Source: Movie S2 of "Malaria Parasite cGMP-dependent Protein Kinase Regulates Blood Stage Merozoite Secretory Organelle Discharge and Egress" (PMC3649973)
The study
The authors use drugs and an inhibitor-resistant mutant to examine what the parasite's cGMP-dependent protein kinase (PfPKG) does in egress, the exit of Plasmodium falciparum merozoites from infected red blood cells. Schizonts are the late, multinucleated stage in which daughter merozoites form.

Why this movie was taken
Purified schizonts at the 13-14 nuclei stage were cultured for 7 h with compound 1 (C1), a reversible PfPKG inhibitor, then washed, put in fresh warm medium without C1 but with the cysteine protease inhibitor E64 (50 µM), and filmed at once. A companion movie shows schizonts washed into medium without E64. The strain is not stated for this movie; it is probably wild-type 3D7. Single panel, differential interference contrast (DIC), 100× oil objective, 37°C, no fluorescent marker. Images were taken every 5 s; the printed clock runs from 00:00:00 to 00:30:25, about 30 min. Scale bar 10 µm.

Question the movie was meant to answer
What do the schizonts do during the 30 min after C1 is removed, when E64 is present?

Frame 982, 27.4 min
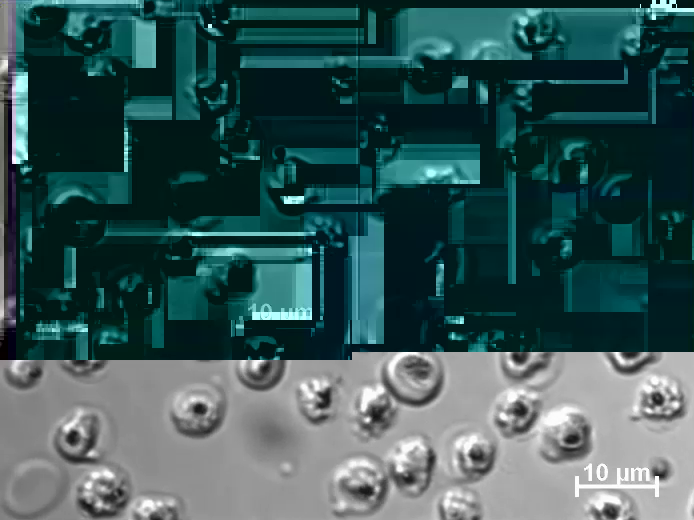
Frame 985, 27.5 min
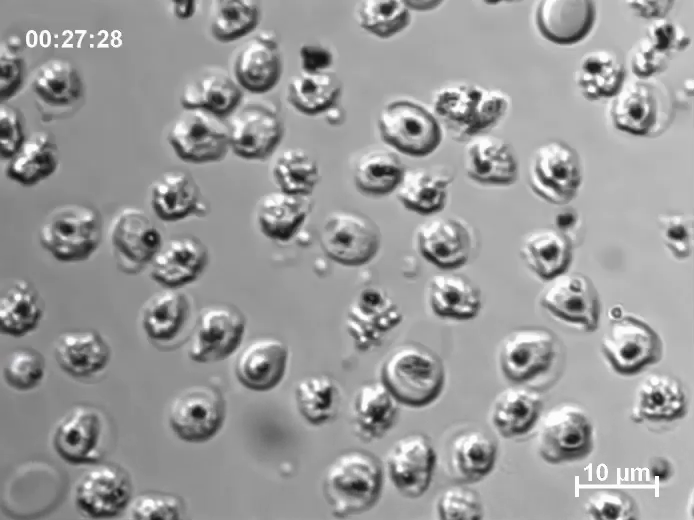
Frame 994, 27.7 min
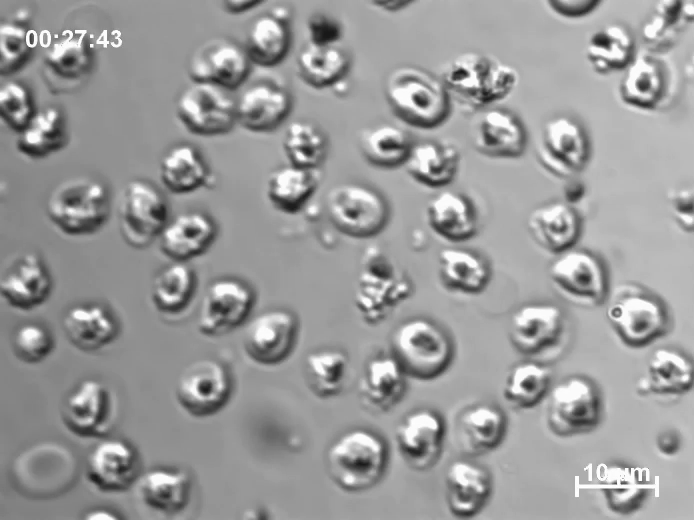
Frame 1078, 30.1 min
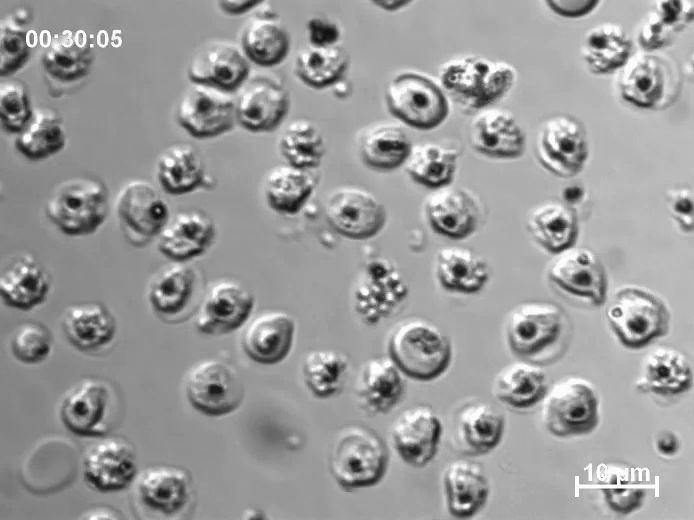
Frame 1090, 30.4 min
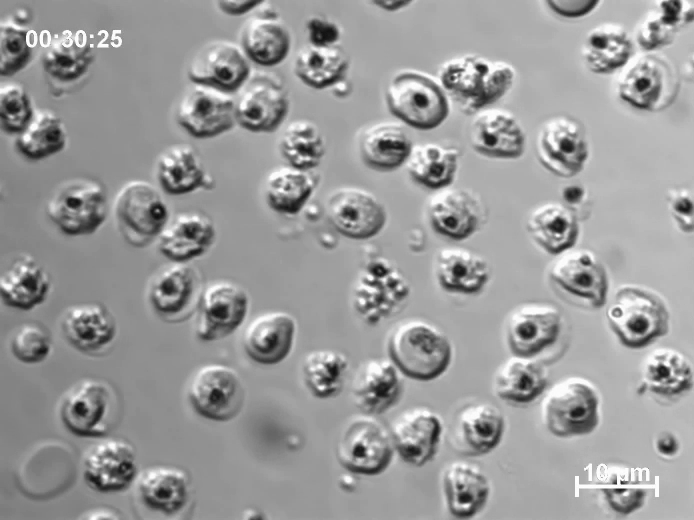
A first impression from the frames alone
The accidental defocus acts as a refractive test: unruptured schizonts become bright and lens-like, but the responder does not. Seen: from 27:43 to about 29:24, most schizonts, including rimless strongly beaded ones, become smooth bright bodies with dark edges. The responder stays a low-contrast lobed cluster with no common lens-like body. Established: dense haemoglobin and packed parasite cytoplasm raise refractive index, and DIC contrast falls when the host cell becomes permeable. Inference: the responder's enclosing space probably matches the medium. Most beaded cells probably still hold dense contents, which weakens the idea that many of them had quietly broken their vacuoles. Packed merozoites alone might still refract strongly, so this is suggestive only.

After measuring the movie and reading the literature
Defocus adds little to spotting a ruptured schizont
When the microscope slipped out of focus, the one infected cell in 41 that had clearly broken open inside still looked like a cluster of separate daughter parasites while most neighbours blurred into bright blobs; but it already stood out in the sharp images, and the blur is not a proven test of which other cells had opened.

What cannot be shown comes first: this film has no permeability dye or vacuole marker, only one clear responder among 41 measured cells, and no matching focus slip in the paper's other movies. The refractive cause is untested.

E64 lets malaria parasites break their inner vacuole and makes the leaky red cell hold together. In this film one cell visibly takes that step. The first reader proposed that a late focus slip acts as a refractive test, separating it from dense, unopened neighbours.

The slip is real. Sharpness drops abruptly at frame 993 with a rigid shift of about 3 um, and recovers stepwise after frame 1051. Most schizonts swell into bright, smooth bodies while the responder keeps its lobes. The median largest bright patch doubles (116 to 241 px), against 79 to 99 px in the responder.

Two parts of the wording fail. The responder is not low in contrast: its fine contrast is the highest of 41 cells, in focus and out; only whole-cell contrast is low. Nor is it alone in lacking a large bright patch: five of 40 others have smaller ones, and one beaded neighbour stays lobed. A pale ghost scores about 6 on coarse contrast and the responder about 20, so it remains strongly refractive.

Defocus also adds little. Rankings in and out of focus correlate at 0.84-0.89, and the responder loses contrast much as its neighbours do. It stood out four minutes earlier: between frames 841 and 865 its rim faded, merozoites separated, and its fine-to-coarse ratio rose from about 0.75 to 1.3, the largest step of the 41 tracked cells.

The ordinary reading is that this cell ruptured its vacuole and probably porated its host membrane. Separated merozoites alone would give the same blurred picture. The inference that bright beaded cells are still intact cannot rest on one positive; one such cell rounded up suddenly early in the film and still blurs into a bright body, and the paper's blot shows most substrate processed by 30 min.

The source paper reports no egress in E64 and, in what I read, does not discuss the slip or this cell. The same group later showed, with phalloidin in E64, that sudden DIC loss and greater merozoite visibility coincide with host-membrane poration, at a mean of about 27 min in controls. The event is known; the defocus test is an unvalidated by-product.

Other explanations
1) Geometry only: separated merozoites cannot fuse into one lens at this defocus, whatever the fluid around them. For: merozoites visibly spread, and compact beaded cells mostly merge into blobs. Against: the rim fades over the same frames as separation, which this does not need. About 50% as a sufficient account of the defocus picture; compatible with the best explanation, which names the underlying event.
2) The responder lies at another height. For: single merozoites stay resolved. Against: its fine-contrast loss (0.88) is typical (median 0.84, rank 29/40) and its pigment body blurs too. About 15%; cannot be settled without a z-stack.
3) Clipping makes neighbours look more lens-like. For: near-saturated area rises from 2% to 7%. Against: the responder's ratio is also highest in focus (refocused rank 40/40). A contributor; about 10% as main cause.
4) Compression or corrupted frames. Against: decoding failures are brief (99-103, 981); the defocus lasts about 100 s with a rigid shift and stepwise recovery. Under 3%.
5) Some beaded cells are already past vacuole rupture but look dense because their merozoites stay packed. For: Figure 2D shows most MSP1 and SERA5 processed within 30 min of C1 removal in E64, so most schizonts had activated SUB1; b_710's sudden rounding. Against: published rupture in E64 shows as sudden DIC loss with mobile merozoites, and no other cell has a step as large as the responder's. About 20%, and defocus cannot exclude it.

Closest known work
Nearest: PMC5500368 (opened by passages; same group, 2017). PKG-inhibitor washout into E64, DIC plus fluorescent phalloidin; PVM rupture seen as sudden loss of DIC and greater merozoite visibility, always coincident with phalloidin entry; mean labelling time 27.2 min in controls. Same drug logic and optical signature on a similar timescale; differs in having a dye, in compound 2, and in not using defocus.
PMC5612957 (opened by passages): heparin-trapped merozoite clusters have mostly broken PVMs and 95.6% are phalloidin-permeable, against 0.55% of normal-looking schizonts. Same link between a visible cluster and permeability; different inhibitor.
PMC3564835 (opened by passages): DIC with calcium dyes; vacuole swelling and poration before egress.
PMC8889714 and PMC5026369 (abstract openings only): optical tomography and quantitative phase of infected cells; no E64 egress in what was shown.
Left as new: only the unvalidated idea of reading accidental defocus, from one responder; my searches did not find it in print.

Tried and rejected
Automatic segmentation merged cells; replaced by hand-placed discs. Low-pass peak and its change on defocus: responder inside the range (5th lowest; change rank 22/40). Coarse contrast over nine disc/filter settings: low but robust z never beyond about -2. Bright-patch area at three thresholds: overlapped by 5-8 cells. Beaded versus other cells: weak differences. Ghost and blank controls: the coarse measure does detect absence of a refractive body (about 6 and under 1).
Search for a second positive by backward tracking of all 41 cells: responder step 0.67, next cell '338' 0.40 at frame 69, then 0.29. In crops '338' turns gradually more beaded and lies against a dark mass that enters its disc, so I do not count it; its defocused image keeps several bright spots. Four cells end with a tracked ratio above 1.0 (responder, 338, b_645, b_320), so that ratio is not unique in focus. Search for a matching defocus in S1, S3, S4: none usable.

